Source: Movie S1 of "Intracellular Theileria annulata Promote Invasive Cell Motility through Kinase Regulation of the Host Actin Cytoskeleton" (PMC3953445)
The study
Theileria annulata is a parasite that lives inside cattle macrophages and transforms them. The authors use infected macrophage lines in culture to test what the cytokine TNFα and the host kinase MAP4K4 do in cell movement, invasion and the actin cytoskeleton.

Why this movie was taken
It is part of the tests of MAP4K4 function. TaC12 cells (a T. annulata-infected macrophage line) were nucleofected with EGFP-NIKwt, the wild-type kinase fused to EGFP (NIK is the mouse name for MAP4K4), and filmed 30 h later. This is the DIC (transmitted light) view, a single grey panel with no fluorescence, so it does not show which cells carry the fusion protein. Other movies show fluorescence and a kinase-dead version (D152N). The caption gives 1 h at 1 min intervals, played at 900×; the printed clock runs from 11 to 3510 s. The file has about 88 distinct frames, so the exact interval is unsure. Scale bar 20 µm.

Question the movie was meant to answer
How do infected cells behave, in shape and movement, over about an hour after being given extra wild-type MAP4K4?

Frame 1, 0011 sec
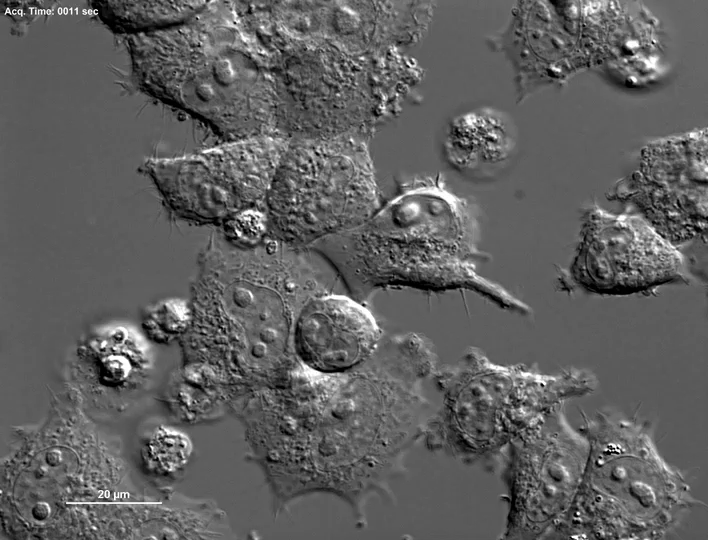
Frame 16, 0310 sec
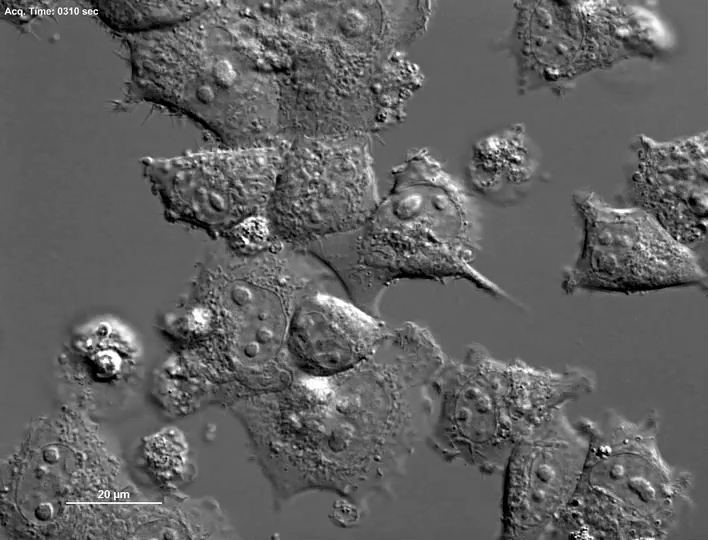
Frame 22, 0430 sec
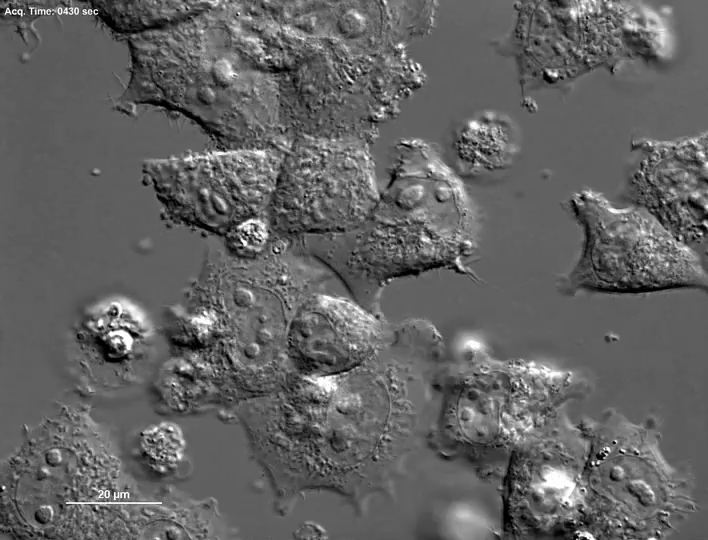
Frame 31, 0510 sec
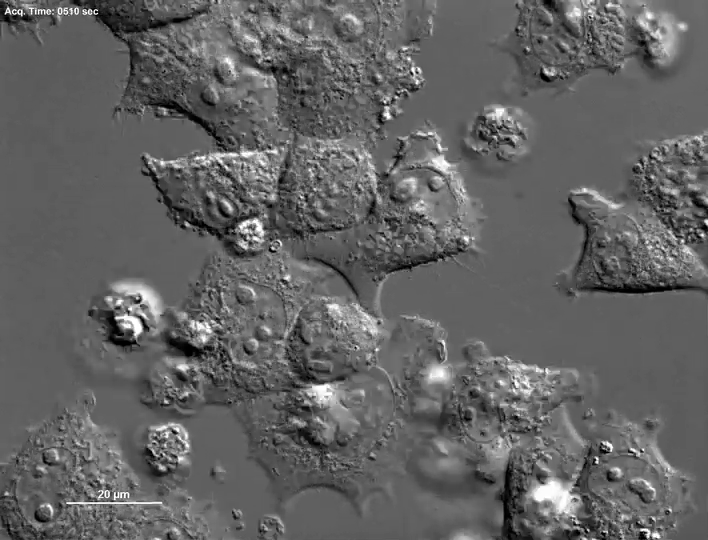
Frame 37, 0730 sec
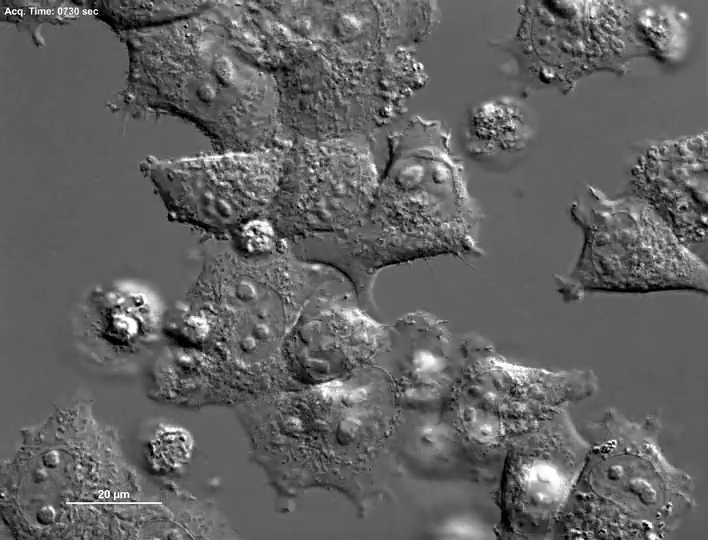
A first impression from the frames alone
A coarse round body stays just ahead of the travelling cell along nearly the same path. Frames: a granular, probably dying, round body lies a few micrometres beyond the front at the start. From roughly frame 31 to 79 it shifts about 15 µm (rough estimate from the sheets) in the cell's direction of travel, keeping a similar short lead, while a similar body pinned at the island's lower junction stays put. Notes 0-18 treat such bodies only as loose debris. Inference: the front may push or drag it through thin membrane not resolved in DIC. Alternatively, the cell may be steered toward a corpse by released attractants, which is known for macrophages in other work. Either would give this cell a directional cue its neighbours lack, separate from extra MAP4K4. Plain drift in the medium could also look like this.

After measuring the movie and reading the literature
Dying cell shifts beside a migrating infected cell
In one movie, one round, probably dying cell kept about 5 µm from the side of a migrating parasite-infected cell for some 20 minutes and then ended up on a different cell; what moved it is unknown, and the migrating cell kept going without it.

What moved the body cannot be told from these movies: there is one body, one migrating cell, no tether or death label and no perturbation. What can be told is where it went.

The moving cell carries EGFP-NIK, as the fluorescence twin S2 shows. A round granular body, probably a dying cell, travels near it. Over 21 minutes (frames 10-73) the body moves 20.8 µm up the field, the cell's top edge 20.6 µm and its centroid 17.1 µm, with an edge-to-edge gap of 4.7 ± 1.3 µm over frames 1-73. DIC and fluorescence tracks agree. Drift does not explain it: two of two reliably tracked control bodies stay put.

The first description needs correction. The body is not ahead of the front but 14-20 µm to its right, nearly level with it. In the first three minutes it moves 6.4 µm towards the cell, against its travel. After about frame 73 it departs up-left, goes out of focus and comes to lie over the lobe of another cell.

Steering by the corpse is unlikely but not excluded from one cell. The cell heads 13° right of vertical while the body's bearing is 27-46° up to frame 73. When the body has gone up-left, the cell turns further right and continues at 0.56-0.72 µm/min, compared with 0.76 before.

Pushing or dragging by the EGFP cell remains a real possibility. My step-correlation test found nothing, but simulations show it would miss full coupling about half the time and gives 20% false alarms, so it counts for nothing. The gap is steadier than in shuffled versions of the body's path (P = 0.004 from frame 1, 0.08 from frame 10), which favours a link; a body gliding at constant speed would look almost as steady. No excess green signal lies in the gap, although blur could hide a tether.

I slightly prefer mixed contacts (about 55%, against 30% for the EGFP cell alone). The body closes from 13.5 to 2.1 µm on the upper-right cell by frame 67, seems joined to it by strands, and finishes on a third cell. In Movie S3 one body shifts about 15 µm beside a kinase-dead cell that moves 3.6 µm, so such shifts do not require a migrating expressing cell; that is one case, also of unknown cause.

The source text searched and Figures 3, 6 and S4 do not mention the body. Macrophages approaching, enveloping or drawing in corpses are known. This adds at most one ambiguous instance, of low interest.

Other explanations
1. The EGFP cell mainly pushes or drags the body through contact not resolved in DIC: about 30%. For: steady gap and matching net displacement. Against: body lies at the side, moves towards the cell in frames 1-10, leaves after frame 73; no excess green in the gap (20.3 vs 19.4 in a control band), though blur could hide a thin tether. The step test does not count against it.
2. Corpse attractant steers the cell: about 5%. For: the body stays within 24-29 µm of the cell centroid at a bearing in the forward half. Against: cell heading 13° right of up while bearing is 27-46° up to frame 73; after the body leaves to a bearing of about 5°, the cell turns further right (23°, then 37°) at 0.56-0.72 µm/min compared with 0.76 before; no engulfment by this cell seen. One cell cannot exclude a weak early cue.
3. The body is a live rounded cell moving itself: about 8%. Rounded, blebbing T. annulata-infected macrophages move in 3D gel (PMC3782453). No viability marker here.
4. Stage or medium drift: about 1%; 2 of 2 control bodies stay put.

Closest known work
Nearest: PMC7262594 (opened in passages): Drosophila macrophages migrate towards and envelop corpses with lamellipods, or reach out with filopods and draw debris in. Same: macrophage-type cells near a corpse, with protrusions able to move it. Differs: infected, transformed cattle cells in culture, and the EGFP cell neither heads for nor engulfs the body. Left as new: at most one instance of a body displaced beside a cell without uptake by it, cause untested.
PMC8213124 (opened in passages): apoptotic blebs attract phagocytes through bound chemokines; attraction is not shown here.
PMC3782453 (opened in passages): rounded, blebbing invasion of T. annulata-infected macrophages in 3D; bears on rival 3.
PMC10300198 (opened in passages): eGFP-MAP4K4 makes A431 cells leave clusters and become motile; bears on the cell's travel, not on the body.

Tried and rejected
Lagged step correlation: no signal, but simulation shows 54% detection at full coupling, 24% at half and 20% false positives, so it is withdrawn as evidence against pushing. The front-centroid check within the cell itself was also weak (zero-lag r 0.24).
Shuffled-path test: came out partly against my reading (P = 0.004 from frame 1, 0.08 from frame 10), so the probability of pushing was raised. A constant-speed path is nearly as steady, so it does not prove coupling.
First segmentation failed; the texture tracker slid off the pinned body and was replaced by a template. Three other bodies or clusters (two upper-left, one upper-right) gave noisy tracks with apparent shifts of about 3-5 µm in frames 10-73, and were not used as still controls. A lower-left phase-correlation estimate jumped implausibly late in the movie and was dropped. Body positions from frame 82 are approximate, as it is out of focus. The upper-right cell's edge jumps at frames 73-79, so its gap is used only to frame 67. The S3 track is approximate.

